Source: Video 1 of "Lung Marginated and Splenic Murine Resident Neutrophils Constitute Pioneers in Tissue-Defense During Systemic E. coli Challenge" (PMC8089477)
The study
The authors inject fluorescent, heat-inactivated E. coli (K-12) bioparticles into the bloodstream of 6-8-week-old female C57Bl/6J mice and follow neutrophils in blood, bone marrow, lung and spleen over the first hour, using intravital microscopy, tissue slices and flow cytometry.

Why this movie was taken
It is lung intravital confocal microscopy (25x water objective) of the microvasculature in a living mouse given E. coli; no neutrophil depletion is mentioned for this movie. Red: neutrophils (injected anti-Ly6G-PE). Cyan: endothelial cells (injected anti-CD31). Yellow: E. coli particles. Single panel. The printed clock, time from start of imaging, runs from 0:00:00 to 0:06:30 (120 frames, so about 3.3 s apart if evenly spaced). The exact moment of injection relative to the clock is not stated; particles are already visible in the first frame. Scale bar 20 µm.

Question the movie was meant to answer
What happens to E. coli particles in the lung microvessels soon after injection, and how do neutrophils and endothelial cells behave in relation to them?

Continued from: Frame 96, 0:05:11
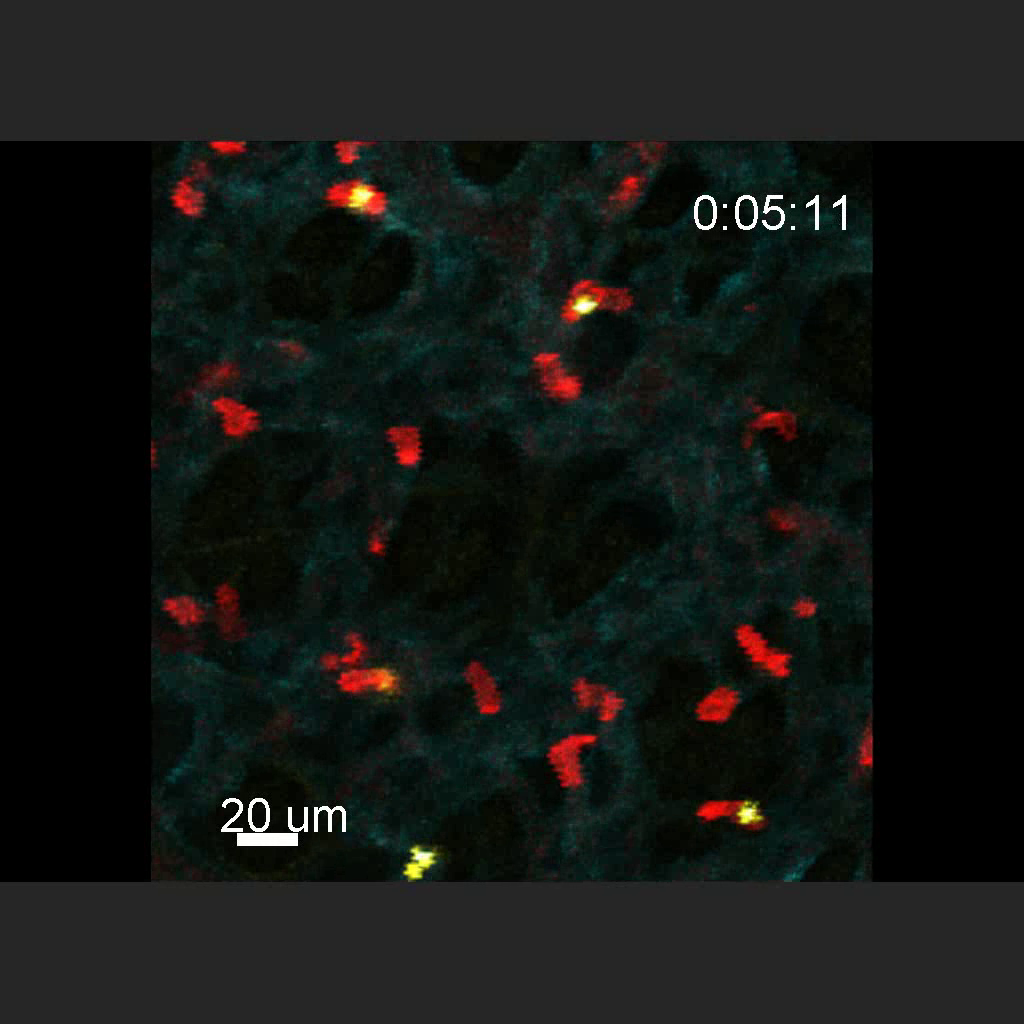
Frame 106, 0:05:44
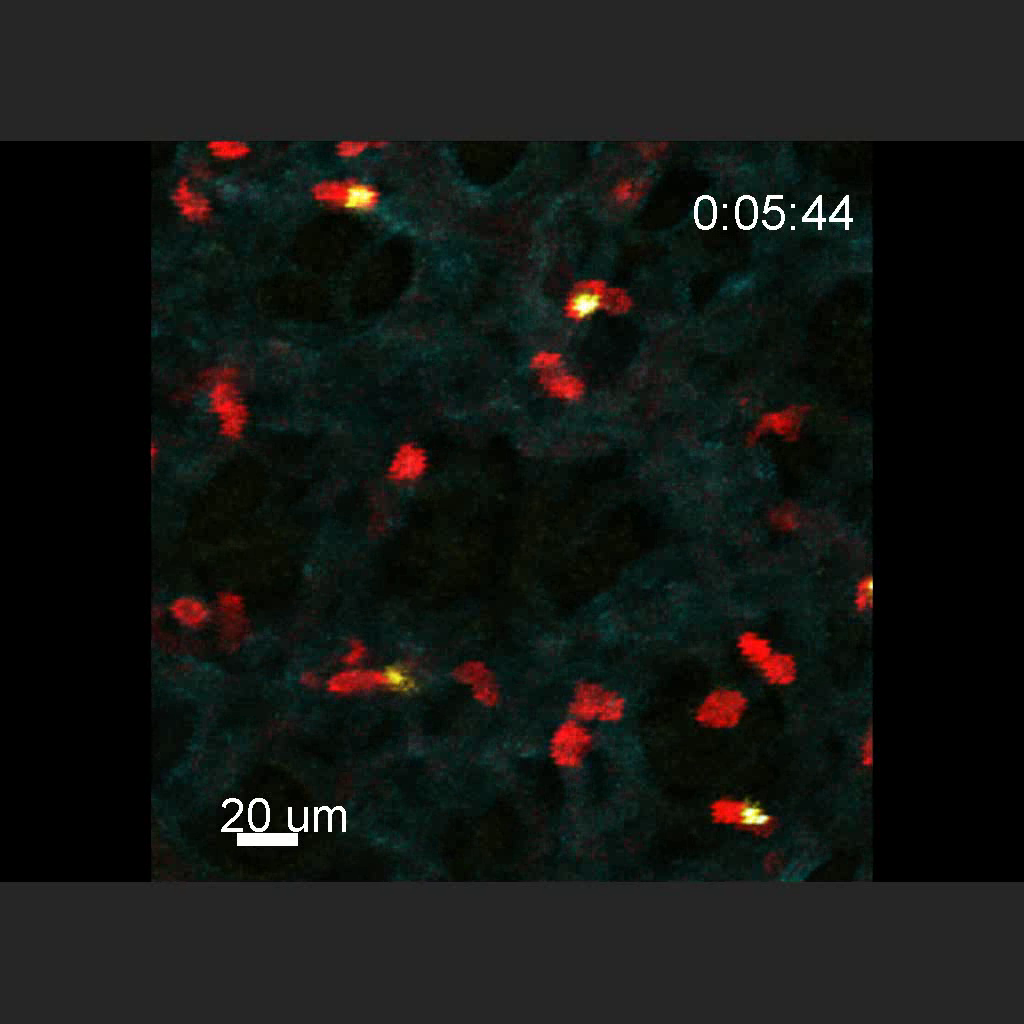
Neutrophils keep hold of bacteria while their bodies rearrange around them. The bottom cell's rear gradually creeps another 3–4 µm toward its particle, so the earlier near-stop was only a pause. Continued contraction against an anchored contact fits, and a little Ly6G signal persists beyond the particle.

The upper cell extends its front about 5 µm along the air-space rim and draws in its rear, while its particle stays put and so ends up near the trailing end by 0:05:44. The cell is probably polarizing to move on in the same direction as before. A particle left at the rear weakens the case for wrapping, though not for attachment. At the lower neutrophil with bacteria at its tip, E. coli signal now extends a few micrometres beyond the tip, favouring surface contact over inward movement. The central cell holds its particle, and the arm of Ly6G signal beside it persists, as a lodged neighbour would.

The hooked lower neutrophil slowly draws in and rounds up, meeting its neighbour again without visible bacteria; contacts here are repeatedly made and broken.

The lower-edge cluster shrinks by 0:05:18 and is gone at 0:05:21, so vascular retention was brief. Ly6G and E. coli signal appear together at the field margin by 0:05:37, from a new arrival or a cell re-entering view.

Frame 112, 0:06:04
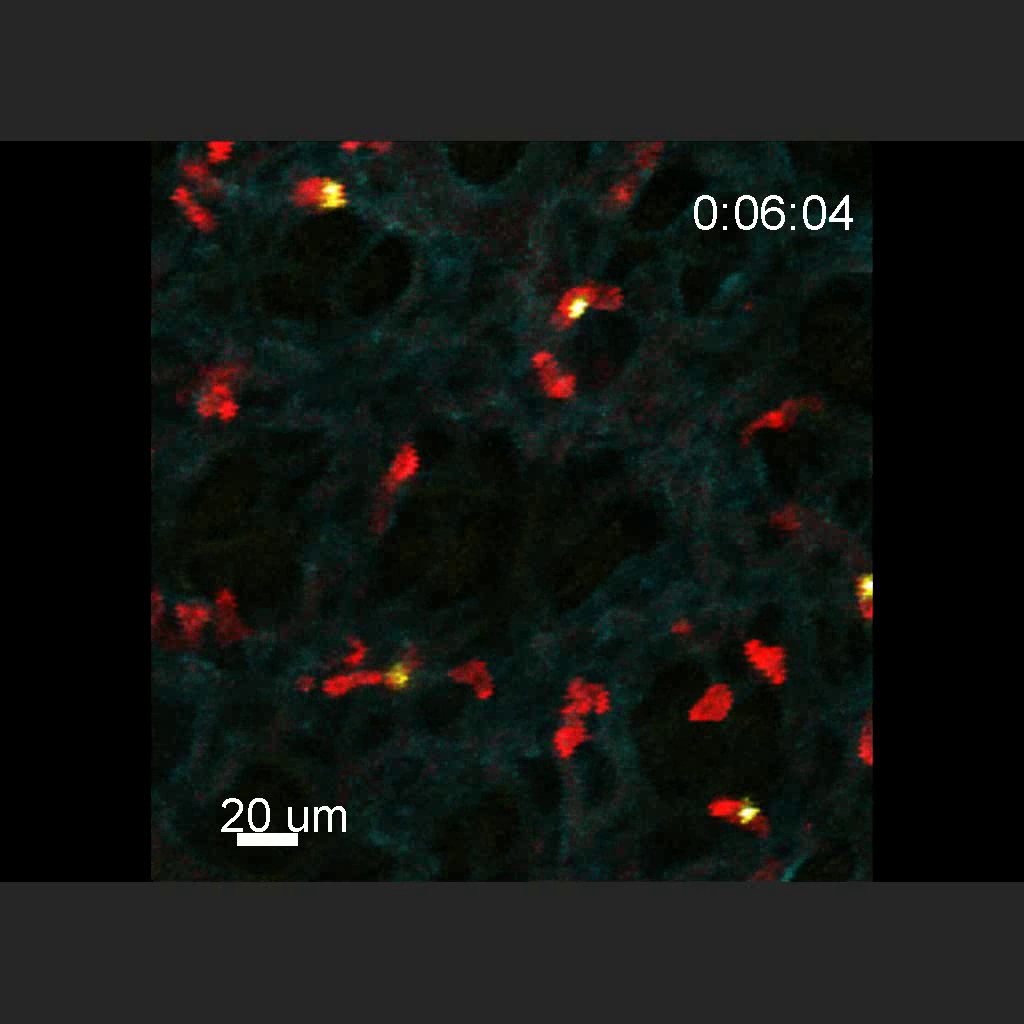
The neutrophil beside the upper air space is again travelling with its bacteria. Over 20 seconds the cell and its particle advance together by roughly 7 µm relative to the air space, in small, even steps rather than a hop, in the direction of their earlier joint advance. The particle trails at the rear, as expected if a crawling cell were dragging it, though slow squeezing by flow could look similar. The pace, about 20 µm per minute, is within reach of a crawling neutrophil. This strengthens the case for firm attachment without showing uptake.

The central neutrophil and its particle stay in place. The particle looks larger at 0:05:44 and 0:05:47 than before or after, but the tissue shifts in those frames, so a change of focal plane explains it and no wrapping is shown. The bottom and lower cells keep their bacteria, and the margin pair persists.

Beside the central air space, the dim profile I thought was moving deeper now joins the neutrophil above it, forming a tapered shape nearly 30 µm long. It may be that cell's own extension, or a second neutrophil returning to focus.

Blood still delivers loose particles: those appearing at 0:05:50–0:05:57 are all gone by 0:06:00.

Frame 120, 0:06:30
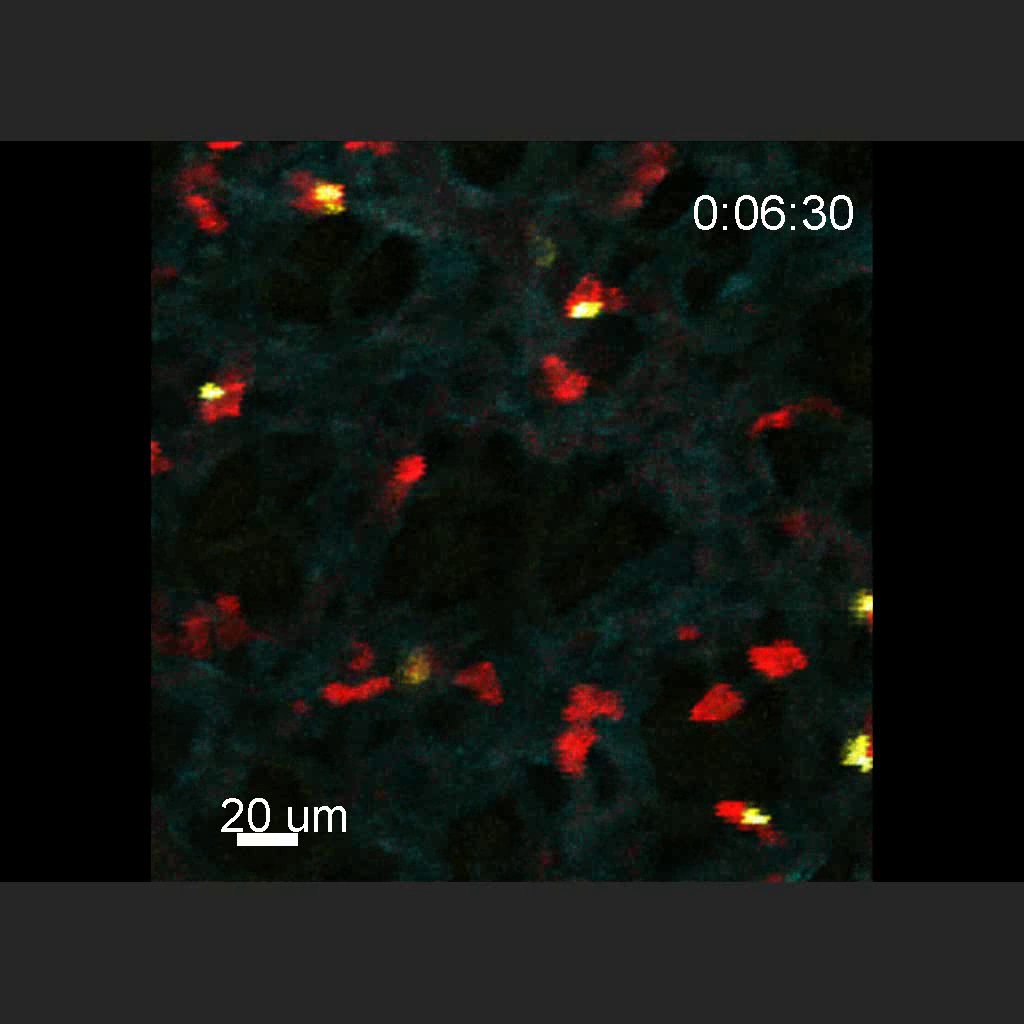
Two neutrophils in the marginated pool appear to gain bacteria as blood delivers a late burst of particles. A previously particle-free cell below the upper air space meets bacteria abruptly at 0:06:17 and still has them at 0:06:30. A cluster that had paused about 50 µm away from 0:06:07 to 0:06:13 is gone at that moment, so bacteria that lodge briefly may be passed on to a neutrophil. A cluster also settles beside a second neutrophil at the field margin. The cells scarcely move toward them, so flow brought the bacteria in; firm capture is unproven after only 13 seconds. Most other new particles vanish within a frame or two.

The lower neutrophil's particle is now a few micrometres beyond its tip, so that contact was probably weak. The central cell keeps its particle at the edge next to the air space; it looks larger in the last frames, but the tissue shifts then too, so a different focal plane is the likelier reason. The upper cell moves 2–3 µm farther, then nearly stops, still with its bacteria, and the bottom cell keeps its own.

Over six minutes, then, bacteria mostly pass through or lodge briefly, and the most durable retention is at a few neutrophils, which can carry their bacteria along the vessel. Contact is clear, but internalization is not.

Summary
Lung capillaries, often narrower than a neutrophil, slow these cells into a marginated pool that meets blood-borne bacteria. At 0:00:00, about twenty Ly6G-labelled neutrophils already occupy the CD31-positive mesh. Blood carries most E. coli particles through within a frame or two, but by about 0:00:26 the upper and central neutrophils contact particles that stay with them to the end. Both cells then move with their bacteria: the upper pair creeps about 20 µm along the air-space rim from 0:01:38 to 0:03:43, pauses, and advances another 7 µm from 0:05:44 to 0:06:04, while the central pair shifts about 17 µm from 0:01:55 to 0:03:56. A second central neutrophil extends to the same particle by 0:01:55, then withdraws around 0:02:37. Near the bottom, a particle lodges without a labelled neutrophil for over three minutes. From about 0:02:44 a neutrophil extends toward it, touches it by 0:03:46, then draws up its rear and moves it several micrometres onward. Elsewhere, neutrophils reshape slowly, probably squeezing, and jump onward with flow. Deliveries fluctuate, with a lull around 0:04:06–0:04:42, and at 0:06:17–0:06:30 a late burst brings bacteria to two more neutrophils.

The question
The movie answers this partly. Most particles pass or lodge briefly, while the longest retention is at a few neutrophils (0:01:55, 0:03:43, 0:04:42 and 0:06:30). Neutrophils gain bacteria in two ways: flow brings particles to resident cells, or a cell extends to a trapped particle (0:03:43 to 0:04:42). The second matches other work, in which lung endothelium sequesters systemic E. coli within seconds and marginated neutrophils then migrate to them (reviewed in PMC7683517). Internalization is not resolved, because particles overlap Ly6G signal in a single plane and often sit at the cell's edge. The endothelium frames the vessels without a clear change. It may hold the bottom particle early on, but an unlabelled cell or a constriction could do so too. The study's companion lung movie, equally long but without visible Ly6G signal and so probably neutrophil-depleted, shows particles arriving, yet none stays beyond about 40 seconds, whereas at least six do so here for over a minute. This fits neutrophils providing durable retention, but it compares one field each, and particle delivery differs.

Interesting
1. The bottom neutrophil's slow protrusion, contact and rear retraction suggest active pursuit of trapped bacteria. Its centre moves at about 13 µm per minute from 0:03:07 to 0:05:11, close to the roughly 10 µm per minute reported for lung neutrophils after intratracheal LPS or E. coli (PMC7683517). I am fairly confident of active movement, less so of chemotaxis, since the capillary may guide the cell. Compare inert beads of matching size, and block the C5a or formyl peptide receptors.
2. Two neutrophils turned similarly at apparently the same lower bend (0:03:17 and 0:03:36). The first was swept away; the second stalled, crept on and hopped about 14 µm along the same path at 0:04:35. Capillary geometry and cell stiffness may thus pace the marginated pool. Confidence is moderate. Test with fast volumetric imaging, a plasma dextran to map vessels and flow, and neutrophils stiffened or softened beforehand.
3. The upper and central neutrophils carry particles for about six minutes and some 20 µm, yet these still lie near cell edges at 0:06:30. Joint travel makes firm binding likely; that uptake is slow, perhaps because clumps are large, is a low-confidence guess, as depth is unresolved. Test with pH-sensitive E. coli, an outside-only quench or antibody stain, and z-stacks.

